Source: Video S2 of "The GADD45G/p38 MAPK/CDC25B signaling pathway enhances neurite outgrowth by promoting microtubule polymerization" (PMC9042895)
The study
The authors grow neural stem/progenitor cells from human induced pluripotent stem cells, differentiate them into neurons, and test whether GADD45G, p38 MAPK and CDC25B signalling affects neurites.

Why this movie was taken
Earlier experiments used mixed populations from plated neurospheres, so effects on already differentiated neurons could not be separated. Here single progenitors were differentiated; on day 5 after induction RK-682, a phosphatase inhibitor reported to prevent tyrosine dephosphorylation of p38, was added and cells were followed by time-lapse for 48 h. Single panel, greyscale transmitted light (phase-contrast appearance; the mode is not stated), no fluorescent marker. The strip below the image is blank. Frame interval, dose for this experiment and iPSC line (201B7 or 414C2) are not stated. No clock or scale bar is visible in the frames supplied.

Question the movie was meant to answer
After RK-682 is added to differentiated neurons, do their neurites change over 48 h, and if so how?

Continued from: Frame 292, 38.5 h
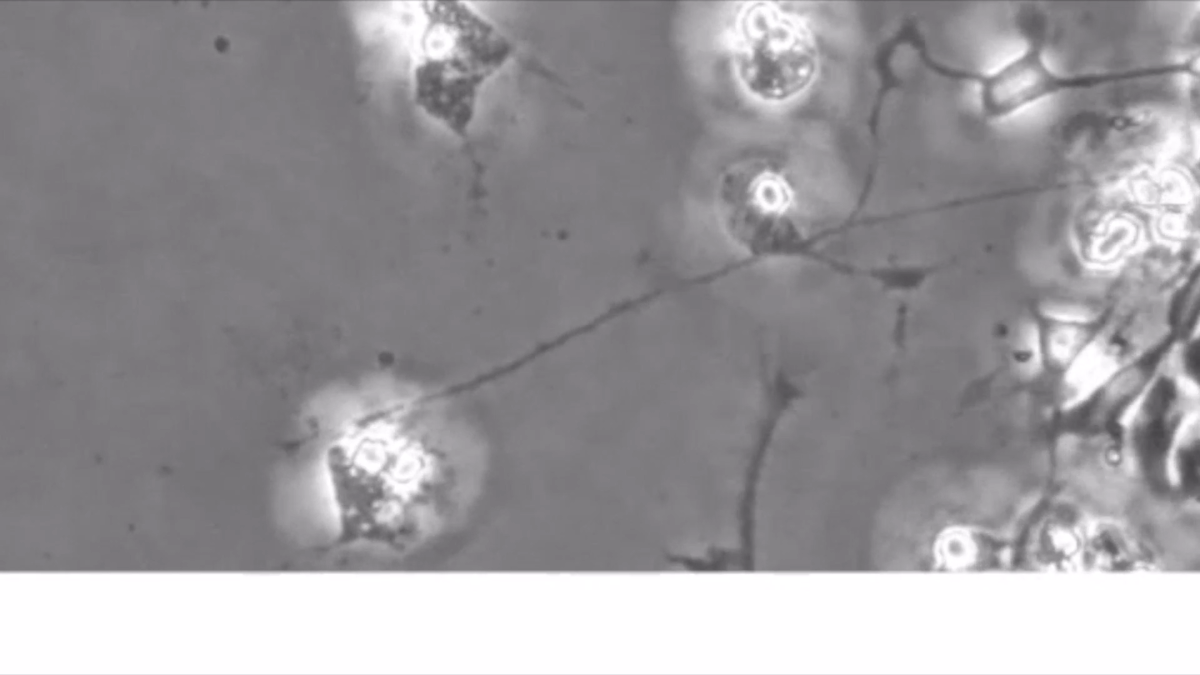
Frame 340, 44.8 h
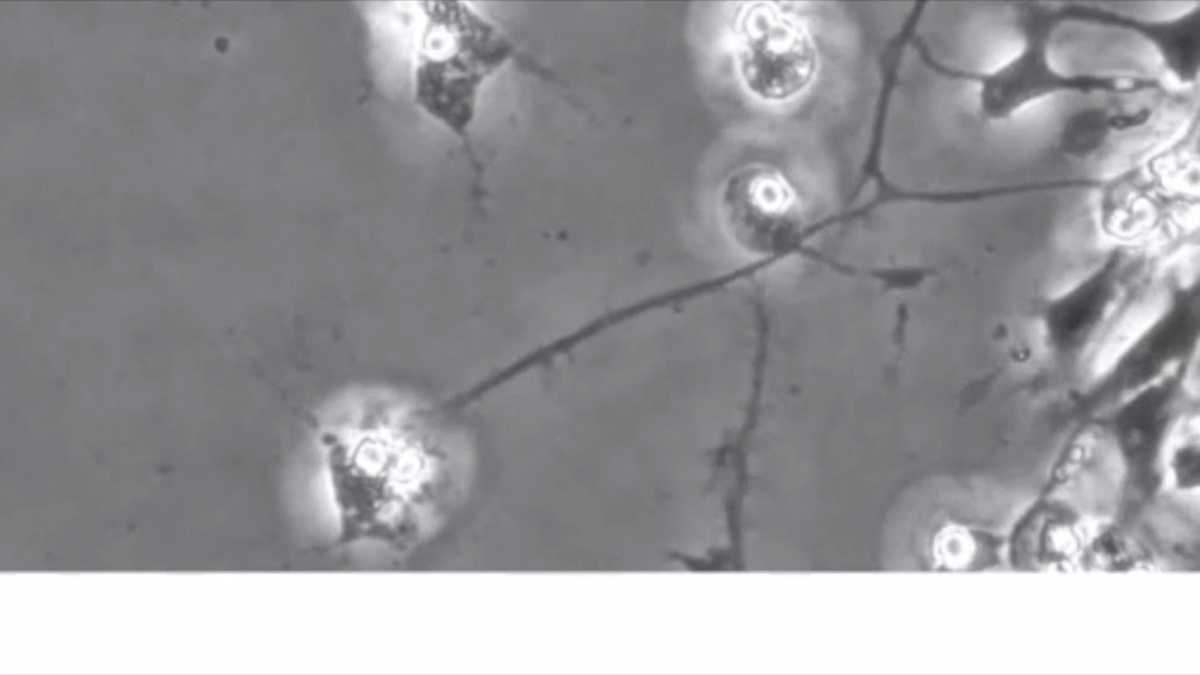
The long neurite proves to be one shaft reaching back to the cluster. At 40.1 h it slips off the curved cell's base and runs as a smooth line from the cluster, past the old ragged tip, to its outer end; by 40.5 h it is back. The curved cell therefore only lends it a reversible adhesion. Its tip meanwhile withdraws from beyond the lower granular cell to just short of it by 39.7 h, then re-enters that cell's halo.

The upper process bends the neurite at 39.3 h, lets go, rejoins at 40.5 h, stops short with a forked tip at 41.7 h, and joins again near the curved cell's base by 42.0 h. From 40.5 h a strand also links it to the upper field edge, so the outermost upper cell may not be its only source. The distal shaft is thick from about 42 h, and by 44.4–44.8 h the arms meet in a taut, webbed Y farther from that base. Zippering, which in mouse olfactory axons reflects adhesion competing with tension [PMC5478281], could bundle two neurites here; cytoplasmic filling could also thicken the shaft.

The process from the field edge touches the shaft at the curved cell's base at 39.3 h and 41.7 h, withdraws about a quarter by 42.4 h, then reconnects by 44.4 h. Lower cluster cells spread and darken as they flatten. Neurites still persist and regrow, but attributing this to RK-682 requires the control.

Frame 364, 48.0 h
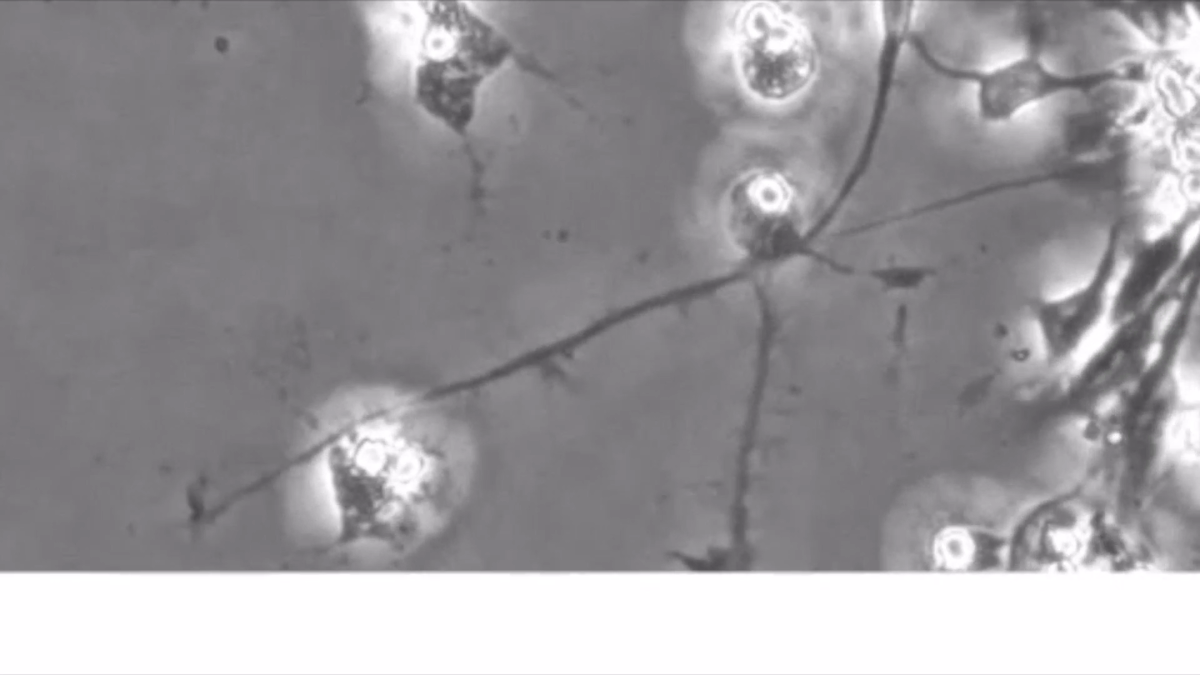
The zippered junction comes apart, and the upper process becomes the main feed to the outward neurite. The Y's web frays by 45.6 h. By 46.4 h the upper process runs straight to the curved cell's base as one thick line with the distal shaft, while the cluster-side arm meets it there, thinning through 48.0 h. The shared length has shortened, so the zippering I inferred at 44.8 h was reversible. The shaft, continuous with the cluster at 40.1 h, may now be carried largely by the upper process, which runs to the field edge and whose soma is not identified.

The tip hooks away from the lower granular cell at 45.2 h, turns back, passes that cell again by 46.0 h and reaches farthest at 47.2–48.0 h, where it ends in a small curl, like a growth cone searching past an obstacle. The process from the field edge stays in contact through 46.8 h, draws back at 47.2 h and has returned by 48.0 h. Lower cluster cells lengthen into parallel strands.

At 48 h, long neurites survive despite repeated losses, so general collapse did not occur here; whether RK-682 promotes outgrowth requires comparison with DMSO.

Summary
These young human neurons build neurites by repeated probing, adhesion and withdrawal, so individual connections are provisional; cytoplasmic filling and tension are inferred. From 0 to 9.5 h, the curved cell repeatedly joins and loses the cluster, while the spindle-shaped cell's soma shuttles along its process. From 9.1 h the curved cell forms a refractile, vacuole-like body; by about 11 h its soma is shrunken and its tip and side branch are frozen, so it is probably dead or dying. Neighbouring neurites keep catching on this remnant and letting go.

From about 11 h, cluster cells disperse. From 15.5 h a neurite, most likely theirs, explores past the remnant, withdrawing almost fully near 21 h and regrowing. The spindle-shaped cell's neurite detaches in stages (27.4–30.5 h). The long neurite survives, first passes the lower granular cell by 33.3 h, and makes several further excursions before 48 h. At 40.1 h it slips off the remnant as one shaft continuous with the cluster. A process re-enters from the field edge at 33.7 h, and upper and cluster arms zipper and unzipper.

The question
This movie answers it partly. Neurites do change after RK-682: they grow, retract and reconnect, and the longest becomes much longer. At 0 h the longest process spans under three widths of the upper granular cell; at 48 h the outer shaft alone spans about seven, probably with more than one cell contributing. Total loss is local, so general collapse is excluded in this field.

In the companion movie, taken by file order as DMSO, processes also extend and retract. Its longest span roughly five rounded-cell widths at 7–10 h but only two to three at 48 h, when its cells are mostly short and broad. This fits better-sustained neurites with RK-682 but cannot establish it: there is one field each, the magnification appears to differ, some cells leave view, and ownership is uncertain. Neither p38 nor CDC25B activity is reported. RK-682 inhibits VHR more strongly than CDC25 in enzyme assays [PMC9031484], so a response would not identify its target.

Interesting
1. The curved cell probably degenerates (9–11 h), yet living neurites keep adhering at its base and tip. A bipolar cell in the companion movie also rounds by 4.8 h and leaves an almost motionless process, so such loss need not come from RK-682. Confidence is moderate to high for degeneration, moderate for a reversible adhesion site. Viability and caspase dyes, then laser removal of the remnant, would test this.

2. The spindle-shaped cell's soma moves back and forth inside an existing process (0–17 h). This could be bidirectional nuclear transport or hauling between anchored ends. I am confident of the movement, not the mechanism. Labelled nuclei, centrosomes and microtubules, with dynein or myosin II inhibition and severing of either process, would separate these.

3. Swellings accompany neurite thickening or advance (6.3–6.7 h and 32.1–33.7 h). Growth-cone-like actin waves might deliver material, but published work disagrees: one study links them to neurite growth [PMC4805541], another finds they do not boost it [PMC5741660]. Confidence is low, because images about 24 min apart cannot follow waves of 2–3 µm/min. Live actin and volume markers, imaged every minute with and without RK-682, would test whether waves predict extension.

